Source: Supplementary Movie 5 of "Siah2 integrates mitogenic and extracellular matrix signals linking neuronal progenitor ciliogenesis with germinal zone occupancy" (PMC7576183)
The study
The authors ask how outside signals (the mitogen Sonic hedgehog, Shh, and the extracellular matrix) and the ubiquitin ligase Siah2 act on granule neuron progenitors, including on their primary cilia, and on whether these cells stay in their germinal zone.

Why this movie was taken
It is one of four movies (2 to 5) of a live ciliogenesis assay. Progenitors isolated from postnatal day 7 wild-type mice were nucleofected, cultured overnight and filmed by confocal microscopy. Venus-Arl13b (apparently green) marks the primary cilium, Kusabira orange-geminin (apparently red) marks S, G2 and M phase, and nuclear BFP (blue) marks cells carrying the shRNA; nuclei with both appear magenta. The file does not name the condition. By the order in the figure it is probably Siah2 shRNA with Shh-N, but this is not certain. The paper gives 7 min intervals for 14 h; this clip's clock runs from 0 to about 8 h. Scale bar 10 µm.

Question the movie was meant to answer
What happens to the primary cilium in the marked cells over the cell cycle, and does either, both or neither daughter of a division have one?

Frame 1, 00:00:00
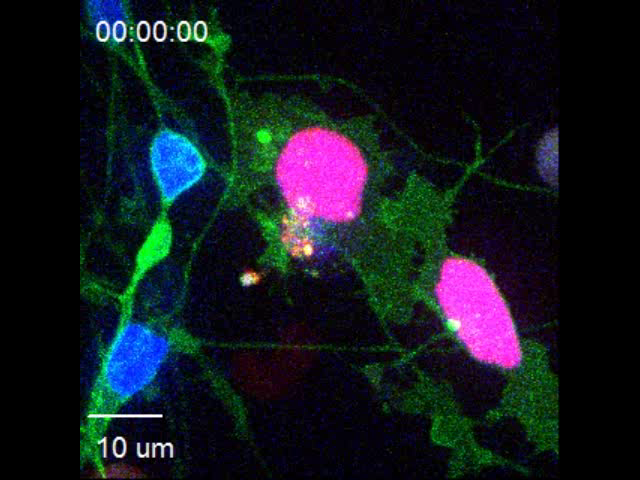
Granule neuron progenitors divide in the outer layer of the young cerebellum, driven by Shh. They receive Shh through the primary cilium, a single antenna built on the mother centriole, where Smoothened and Gli signalling is concentrated. In cycling cells generally, the cilium is dismantled before or around mitosis, freeing the centrioles for the spindle, and rebuilt in the daughters, often not simultaneously. Arl13b, a GTPase of the ciliary membrane, marks it here. Geminin accumulates from S phase and is destroyed at mitotic exit, so its loss should mark the return to G1. The assay asks whether cells carrying the shRNA, probably against Siah2, keep or regrow cilia through division.

Two cells, one central and one to its right, have nuclei positive for both geminin and BFP, with smooth, intact outlines: they are in S or G2, not yet dividing. Each has a compact Arl13b focus, beside the central nucleus and at the edge of its neighbour's, probably a cilium, against weak Arl13b across the spread cytoplasm. The granules below the central nucleus shine in several channels, so they are more likely lysosomes or aggregates than cilia. The smaller BFP-only cells with long processes lack geminin, fitting G1 or cell-cycle exit; one still frame cannot separate these.

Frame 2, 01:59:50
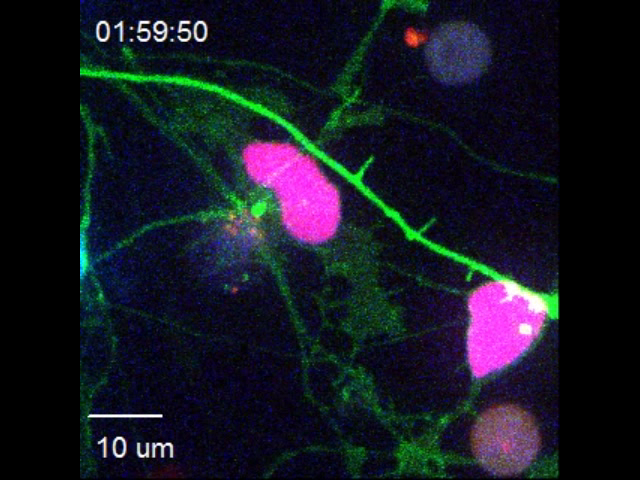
Both geminin-positive progenitors are still between S phase and mitosis after two hours, assuming they are the same cells across the unshown gap: each keeps geminin and BFP in one bounded nucleus, with no rounding up, condensed chromosomes or daughters.

The central cell has reorganised around its Arl13b focus. Its rounded nucleus has become kidney-shaped, and the compact focus now sits in the hollow. If this is the original focus, the cilium and its centrosome have persisted and shifted relative to the nucleus. Microtubules and dynein anchored there could be indenting the envelope, as in other cells approaching division or moving, but cell crowding could also do it. A pale line across the nucleus continues outside it as a fine process, so it is probably that process crossing the cell rather than a fold in the envelope. The multichannel granules lie in a separate dim, rounded body just beyond the focus, so they do not show lysosomes gathering at this centrosome.

The right-hand cell also keeps a compact Arl13b spot over its nucleus. A strongly labelled neurite with short filopodia, probably from another cell, now crosses its edge, so the bright patches there are not reliable cilia.

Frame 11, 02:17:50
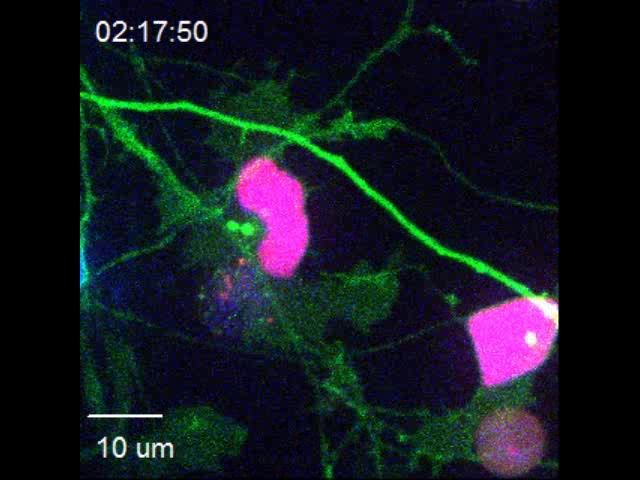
The central progenitor is still in S or G2, with geminin and BFP confined to one kidney-shaped nucleus, but its Arl13b structure has changed from one compact focus to a joined pair about 2 µm apart, still facing the nuclear hollow. The pair appeared within six minutes and then persisted. A short cilium with a swollen tip turning side-on could explain this. So could a cilium pinching off its tip, as cells elsewhere do before resorption, or Arl13b on two separating centrosomes. Without an axoneme or centriole marker, the movie cannot tell these apart, and neither spot has clearly faded, so ciliary loss is not established.

The fine process from the neighbouring neurite still crosses the upper part of the nucleus and moves with that neurite. The granule-filled body has kept apart from the Arl13b pair, which supports its being a separate object.

The right-hand progenitor remains geminin-positive and keeps its single Arl13b spot.

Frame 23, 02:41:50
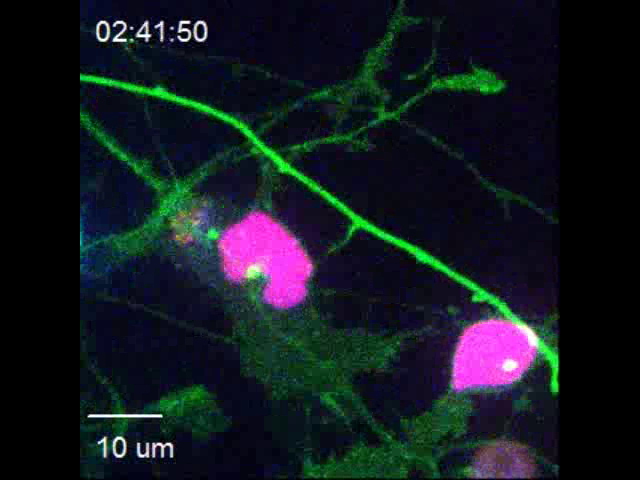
The central progenitor has pulled its two Arl13b spots apart, which makes preparation for mitosis more likely. The pair first closed to nearly touching, then parted to about 4.5 µm within six minutes and 7 µm in the next six, after which the gap barely widened. No Arl13b bridge is visible between them, so a single short cilium seen side-on no longer fits well.

One spot stays in the nuclear hollow and the other lies against the opposite flank of that lobe. This suits two centrosomes separating along the nuclear envelope, as kinesin-5 and dynein drive in other cells before division, each probably carrying ciliary membrane. A shed ciliary tip remains possible, because the outer spot sits beside the granule-filled body and could be attached to it.

The nucleus has become more compact but still confines geminin and BFP, so the envelope appears intact and mitosis has not visibly begun. The right-hand progenitor keeps one spot and its geminin, with no sign of this separation.

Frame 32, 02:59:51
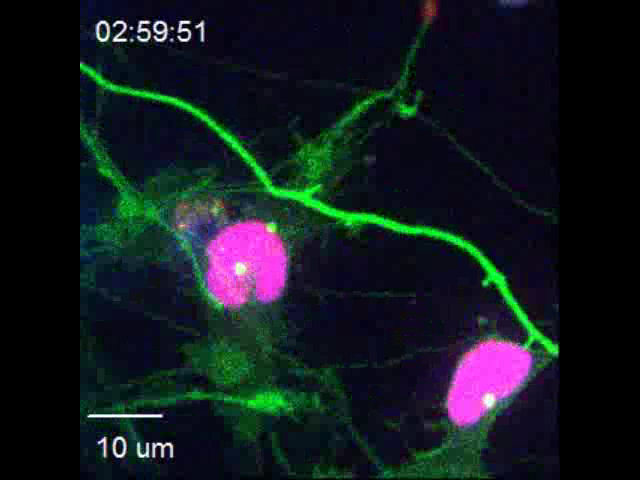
The central progenitor is carrying its outer Arl13b spot around the nucleus, which favours a second centrosome over debris attached to the granule-filled body. In 18 minutes the spot left that body, passed over the nuclear rim and reached the far shoulder, while its partner stayed near the nuclear cleft. Their separation held at about 6-7 µm as the line between them swung by nearly 90°. Nuclear rotation alone is unlikely, because the cleft turned slightly the other way. Microtubule motors at the envelope are probably repositioning a centrosome, although a motile vesicle or shed ciliary tip carrying Arl13b could travel similarly.

The nucleus is rounder but still deeply cleft, with geminin and BFP retained, so the cell remains before mitosis.

The right-hand progenitor's single spot has moved to the edge of its elongating nucleus that faces the thick process, probably bringing its centrosome to that side. The neighbouring neurite threw out and withdrew a broad protrusion within about twelve minutes, consistent with rapid actin remodelling.

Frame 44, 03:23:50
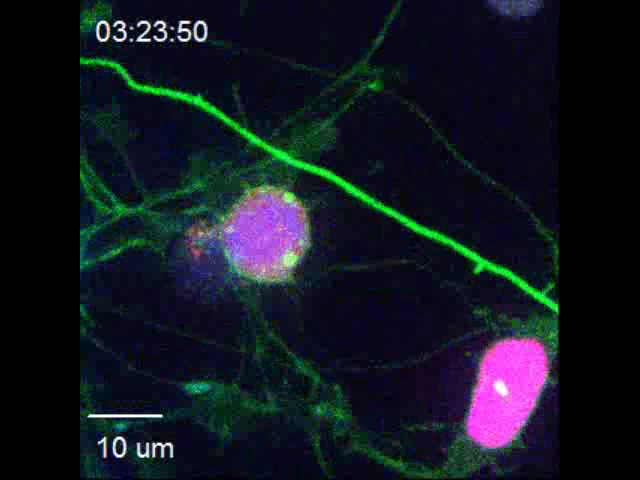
The central progenitor has entered mitosis. Within six minutes geminin spread from the nucleus into the cell body and both processes, so the nuclear envelope has almost certainly broken down; BFP stayed more concentrated in the middle, possibly held by chromatin. Over the next 12 minutes the processes withdrew and the cell went from spindle-shaped to a sphere about 11 µm across, as adhesion loss and cortical actomyosin tension produce in other mitotic cells. Geminin's dimming fits dilution into the cytoplasm, though some destruction is possible.

Both Arl13b spots survived this transition, staying 6-7 µm apart and then reaching about 8 µm near the cortex. This strengthens the case for two centrosomes carrying ciliary membrane, although it does not show intact axonemes. They lie toward one side of the cell, and no metaphase plate is resolved, so spindle poles are likely but unproven.

The right-hand progenitor keeps nuclear geminin and one Arl13b focus, now slightly elongated, perhaps a short cilium seen side-on.

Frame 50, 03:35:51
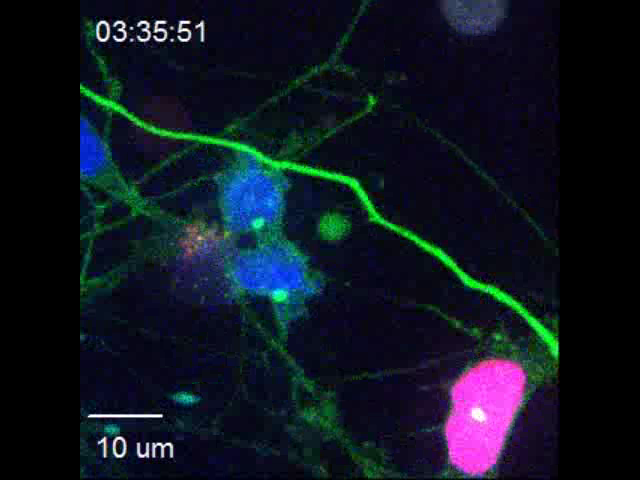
The central progenitor has divided, leaving one Arl13b spot beside each reforming nucleus. Within six minutes the sphere became a BFP-positive dumbbell and lost its geminin. The right-hand progenitor stayed strongly geminin-positive, so bleaching is unlikely; APC/C-driven destruction as anaphase began fits better, and it makes dilution only part of the earlier dimming. The interval from envelope breakdown to anaphase was therefore about 24 minutes. Six minutes later BFP had condensed into two bodies, probably reforming nuclei, and both daughters were pushing out processes. A cytoplasmic connection may remain beside the gap between them, so abscission is unproven.

The spots parted to about 10 µm along the division axis, supporting inherited centrosomes carrying ciliary membrane. Their placement differs, though: the lower daughter's sits on the side away from its sister, while the upper one lay near the furrow and now lies at the edge of the upper nucleus that faces the sister. That weakens a simple spindle-pole reading for the upper spot, unless its centrosome moved toward the midzone, as occurs in some other cells. Each nucleus therefore starts with Arl13b beside it, but it is unsettled which daughter owns the upper spot and whether either spot has an axoneme.

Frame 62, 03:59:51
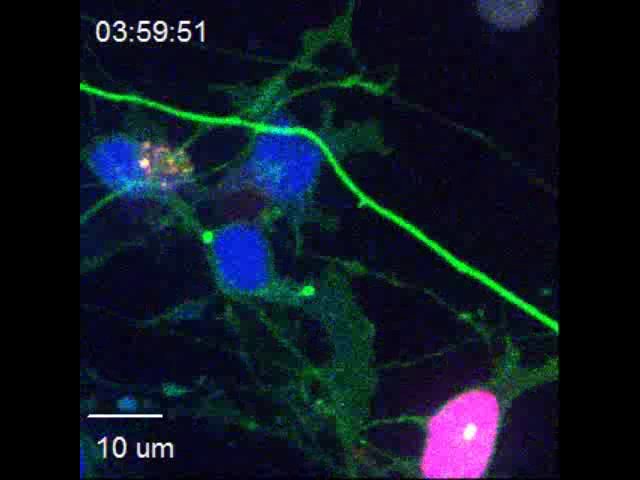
Both daughters are re-entering interphase, but the upper nucleus has parted from the Arl13b spot that lay beside it. BFP has become confined to two smooth, bounded nuclei, fitting restored envelopes and nuclear import, and geminin remains absent, as expected in early G1. The nuclei have moved from about 10 to 14 µm apart, so the daughters are probably respreading and crawling away from each other.

The upper spot lay beneath the upper nucleus until 03:47:51. Within six minutes it was against the lower daughter's nucleus, and it has stayed there while the upper nucleus moved away. The lower daughter may now hold both spots. The spot could instead sit in a fine trailing process of the sister, or on the process of the granule-filled cell, which crosses at the same place.

The lower daughter's original spot has advanced about 5 µm ahead of the nucleus to the end of a short process, much as centrosomes lead nuclei in migrating granule neurons. A centrosome with ciliary membrane is plausible for this spot, but a shed ciliary remnant remains possible for either.

The right-hand progenitor remains geminin-positive with one spot.

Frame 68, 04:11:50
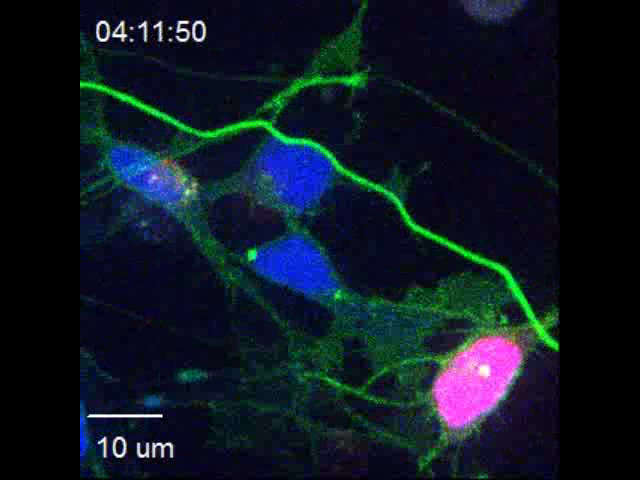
The lower daughter is migrating in two steps, as granule neurons elsewhere do when the centrosome advances first and the nucleus follows. In the first six minutes its leading Arl13b spot moved from about 10 to 17 µm ahead of the nuclear centre, while the process ended in a broad, ruffling sheet, probably its own actin-driven lamellipodium. In the next six the nucleus advanced about 5 µm and tapered, suggesting it was pulled. The spot also came back about 5 µm, to the nuclear tip, so this is not a simple one-way cycle.

The leading spot has become smaller and dimmer. Ciliary membrane may be resorbing, although a focus change could look the same.

The second spot has kept its brightness and now sits at the rear tip of this nucleus. It could belong to this daughter, but a remnant stuck to its surface, or a spot on the neighbouring process that runs past, would look the same.

The upper daughter, about 12 µm away, shows no distinct spot. Faint cytoplasm still spans the gap, so separation is unproven. Both daughters remain geminin-negative.

The right-hand progenitor keeps geminin and one spot, with the sheet now reaching it.

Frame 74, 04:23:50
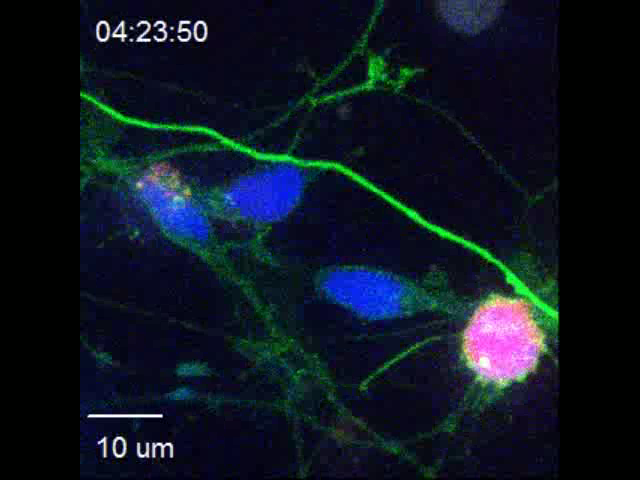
The right-hand progenitor has entered mitosis. By 04:17:50 geminin had spilled from its nucleus into the cell body and toward the thick process, so the envelope has probably broken down. Six minutes later the cell was a sphere about 11 µm across, trailing thin fibres. It keeps one compact Arl13b focus, now near the cortex. Unlike its neighbour before division, it shows no second focus of similar strength, only a broader, fainter patch, so one centrosome may carry most of the ciliary membrane.

The lower daughter has lost its distinct foci. The bright rear spot vanished from the nuclear tip by 04:17:50, when a similar, elongated body appeared about 14 µm away in cell-free space; six minutes later that had gone too. If they are the same object, it was probably a shed ciliary remnant and not an organelle of this daughter. The dim leading spot has also faded, through resorption or focus change. Its sheet narrowed, then the nucleus advanced about 8 µm.

The upper daughter shows a faint perinuclear spot, too weak to call a cilium. The nuclei are now about 19 µm apart and no bridge is resolved, but a thin one could be missed, so abscission remains unproven.

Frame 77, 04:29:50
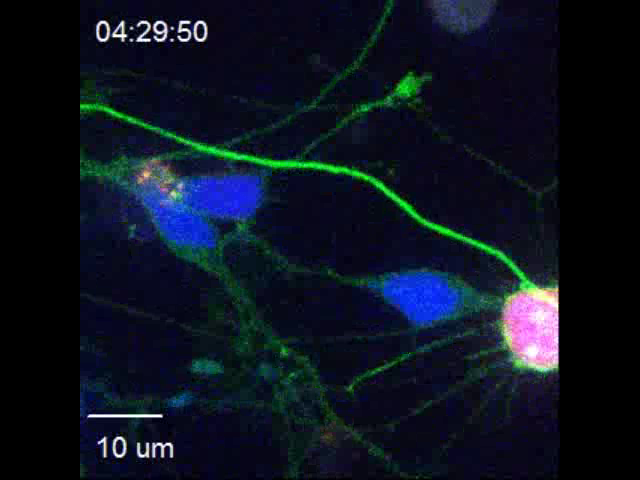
The right-hand progenitor is still in mitosis, and one compact Arl13b focus persists near its cortex. A second, fainter and broader patch lies about 5 µm away, deeper in the cell and beside the bright neurite. The other centrosome could carry some ciliary membrane and have rotated toward focus, but a vesicle, newly delivered Arl13b or neurite signal would look similar, so two ciliary foci are not established here. Geminin stays high, so anaphase destruction has not visibly begun. The cell has shifted about 5 µm, leaving a fan of retraction fibres that probably mark its former adhesions.

The first division's daughters are moving apart quickly, their nuclei now about 29 µm apart. The lower nucleus has advanced roughly 8 µm toward the mitotic cell, and the upper one has retreated about 5 µm against the granule-filled cell, whose granules obscure its faint spot. The lower daughter shows no distinct Arl13b focus. A thin strand with a small bead now runs from its rear toward its sister, perhaps a stretched midbody bridge or a trailing process, so abscission cannot be assumed.

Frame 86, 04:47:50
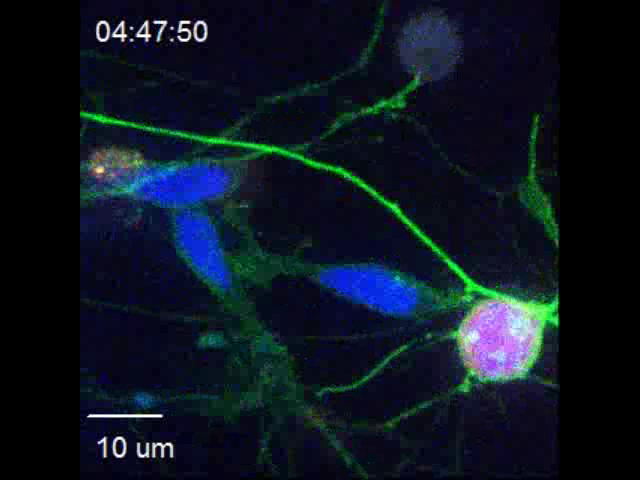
The mitotic progenitor is probably nearing anaphase: its geminin held high for about 12 minutes and then dropped within six, relative to BFP, while the cell stayed an undivided 11 µm sphere. This resembles its neighbour's dimming before division and fits APC/C-driven destruction beginning, though no furrow is visible. One compact Arl13b focus persists near the cortex, now about 3 µm farther round it, perhaps through spindle rotation. The deeper patch did not last. Broader pale patches have now appeared, but they overlap BFP and do not establish a second ciliary remnant.

The lower daughter has reversed. Its nucleus first advanced about 3 µm toward the mitotic cell while its rear strand began opening into a broad sheet, probably actin-driven. Over the next 12 minutes the nucleus retreated some 8-10 µm into the area of that sheet, mostly in the last six, as the sheet narrowed. The strand was therefore more likely a process than a midbody bridge. A faint Arl13b dot now lies at the nuclear edge, too weak to call a regrown cilium. Both daughters remain geminin-negative.

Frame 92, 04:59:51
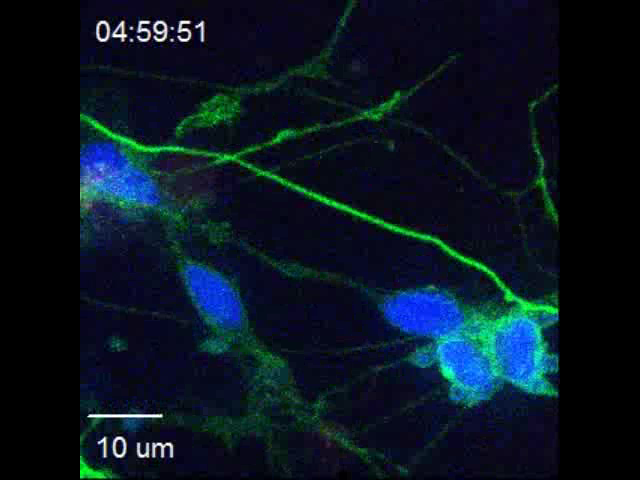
The right-hand progenitor has divided, and its Arl13b focus appears to have gone to only one daughter. Within six minutes the sphere became two touching ovals about 8 µm apart and nearly all geminin disappeared, supporting the earlier reading of APC/C-driven destruction. The focus stayed on the outer cortex of the daughter nearer the first pair, where a spindle-pole centrosome carrying ciliary membrane would end up. Its sister shows no distinct focus, although one could lie out of the focal plane. The pale patches seen before division therefore probably were not a second ciliary remnant.

Six minutes later BFP is concentrating into two nuclei, probably as envelopes reform, and the outer surfaces are blebbing, as actomyosin tension causes in other cells leaving mitosis. The focus is now hard to separate from the bright rim. Abscission is unproven.

The first division's lower daughter has advanced about 7 µm to touch the new pair; a faint Arl13b dot persists at its nuclear edge. Its sister's Arl13b remains obscured by granules.

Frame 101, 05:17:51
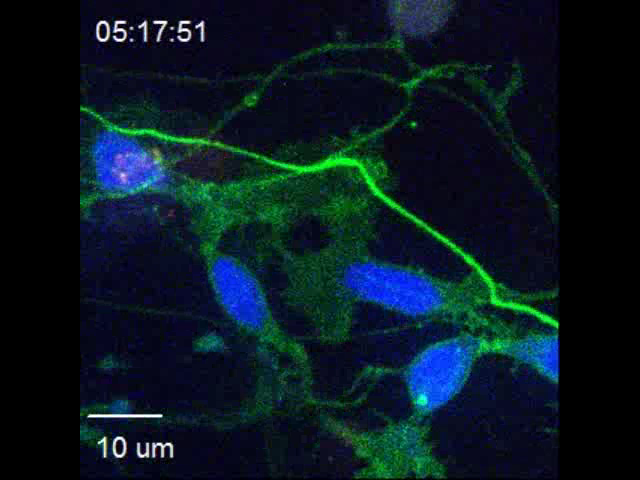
The second division's daughters are returning to interphase unequally equipped: one retains a compact Arl13b focus, while its sister shows no sustained one. Arl13b survived mitotic exit in this cell, favouring a centrosome with inherited ciliary membrane, but a rounded focus does not prove an axoneme, and the sister's may lie out of focus. Both have smooth BFP nuclei without geminin, as expected in early G1. The Arl13b-rich membrane between them shrank to a narrow connection as they separated, so the furrow is probably resolving, though abscission remains unproven.

In the retaining daughter, blebbing gave way to two processes. Its focus shifted around the nucleus to face the lower one, which spread into a broad sheet, so its centrosome is probably orienting toward that protrusion.

The first division's lower daughter pressed about 6 µm toward the new pair, then reversed by a larger distance, its nucleus elongating toward a growing sheet of uncertain ownership. Its faint Arl13b dot briefly sat just outside the nucleus and is now barely detectable. Granules still obscure its sister's Arl13b.

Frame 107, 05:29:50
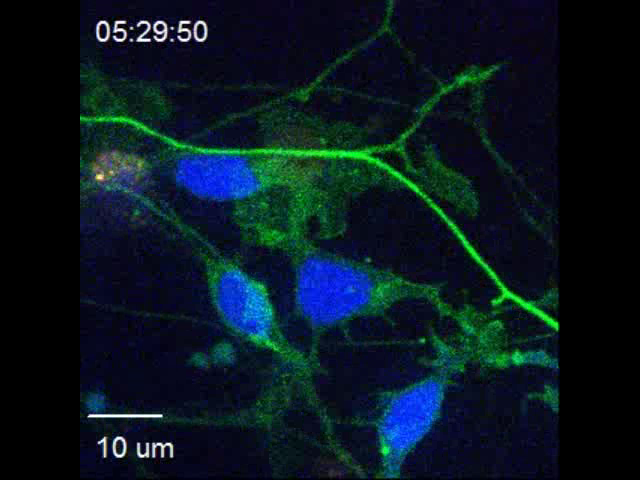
The second division's retaining daughter is migrating away from its sister with its Arl13b focus in front. The focus advanced about 8 µm down the leading process and the nucleus about 7 µm, mostly together, while the nucleus became slimmer. A persistent focus at that nuclear tip fits a centrosome with retained ciliary membrane, with microtubules and dynein probably coupling it to the nucleus. Its sister's nucleus has left the field; a bright Arl13b patch in the remaining process could be bridge membrane, so that daughter's ciliary state cannot be judged.

The first division's lower daughter moved its nucleus about 8 µm into the area the sheet had occupied, mostly in six minutes, so at least part of that sheet was probably its own. Its Arl13b dot persists, faint, just outside the trailing nuclear edge.

The upper daughter has moved about 12 µm clear of the granules, and its unmasked nucleus shows no distinct focus. Loss is likelier, though the bright neurite could hide a weak one. Geminin remains absent from all these visible daughter nuclei.

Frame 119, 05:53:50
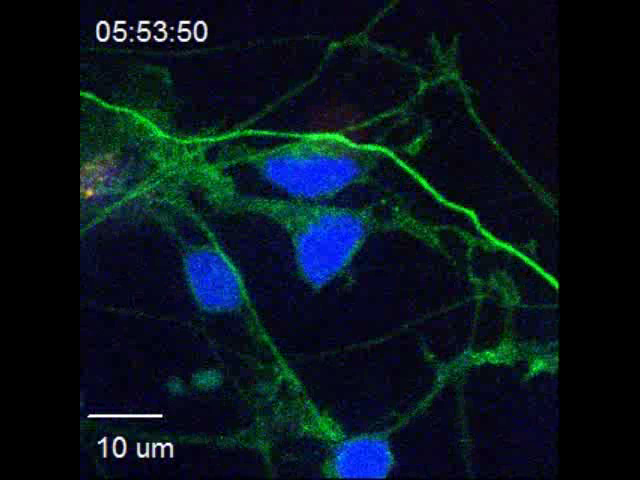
The first division's daughters have come back together without either visibly rebuilding a cilium. The upper daughter made most of the approach: its nucleus moved about 9 µm in the first six minutes, entering the broad sheet that lay ahead of it, then 3-4 µm more before stalling. That sheet was probably its own lamellipodium, with actomyosin and microtubule motors driving the nuclear burst. Its sister's nucleus shifted 5-6 µm toward it, reducing their separation from about 22 to 10 µm.

The upper daughter shows only diffuse Arl13b near the neurite. The lower daughter's nuclear-edge dot is no longer traceable; small dots instead appear 9-10 µm from its nuclear centre, near its process. They may be vesicles or a displaced ciliary remnant, weakening the idea that the earlier dot marked a centrosome.

The second division's retaining daughter moved about 8 µm in twelve minutes, then slowed. Its leading tip reached the field boundary and its focus is no longer visible, so loss cannot be inferred. Geminin stays absent from these nuclei, consistent with G1 or cell-cycle exit.

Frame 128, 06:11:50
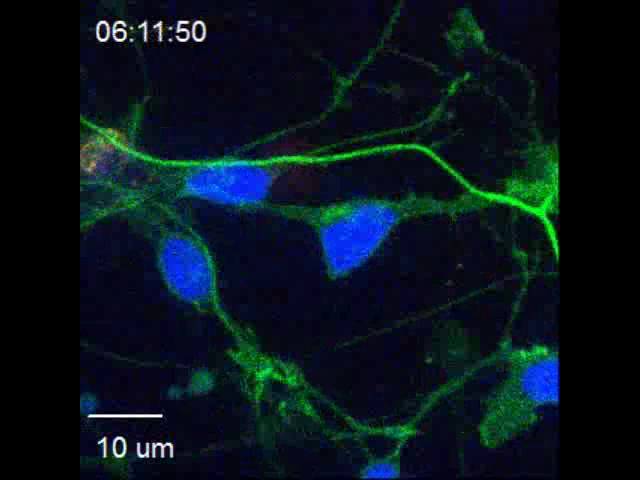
The first division's daughters are parting again, so their contact was brief, and neither visibly rebuilds a discrete cilium. The upper daughter barely moved for six minutes, then its nucleus travelled about 7 µm and another 4-5 µm back toward the granule-filled cell, probably in an actomyosin- and microtubule-driven burst, widening the separation from 10 to nearly 19 µm. Its sister pushed out a broad, probably actin-driven protrusion within six minutes, narrowed it and withdrew it by 06:11:50, while keeping a process toward a spreading sheet on the opposite side from the upper daughter. It seems to test several directions before committing.

The lower daughter's scattered dots are gone; a short Arl13b-rich band now flanks its nucleus, more likely crowded cytoplasm or membrane than a cilium.

The second division's retaining daughter has largely left the field. A BFP-positive nucleus entering nearby, joined to it by a process, is probably its returning sister; it shows no clear focus or geminin.

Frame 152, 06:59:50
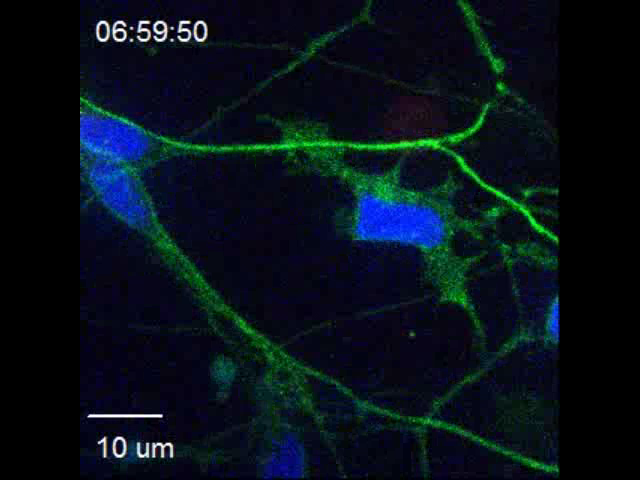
The first division's daughters are moving far apart, and about 3.4 hours after mitosis neither visibly has a compact Arl13b focus. The upper daughter's nucleus has travelled about 17 µm, fairly steadily at first and then more slowly. It slid under and across the bright neurite, which kinked around it, and now lies at the field edge beside another BFP-positive cell.

The lower daughter moved only about 6 µm. A broad sheet, probably its own, reached almost to the departing daughter by 06:41:50, then drew back, while short branches and another sheet formed on the opposite side. This supports actin-driven exploration without commitment to one leading process. Separation has grown from 19 to about 40 µm with only the bright neurite visibly crossing the gap, so abscission is likelier, though the neurite could hide a thin bridge.

The Arl13b-rich band has stayed on the same flank of the lower daughter's nucleus, sliding between the bases of its processes. Its broad, grainy form and its persistence fit Golgi or vesicles around a centrosome better than a cilium; patches at process tips are probably crowded membrane. Both daughters remain geminin-negative, consistent with G1 or cell-cycle exit. The second pair is too far out of view to judge.

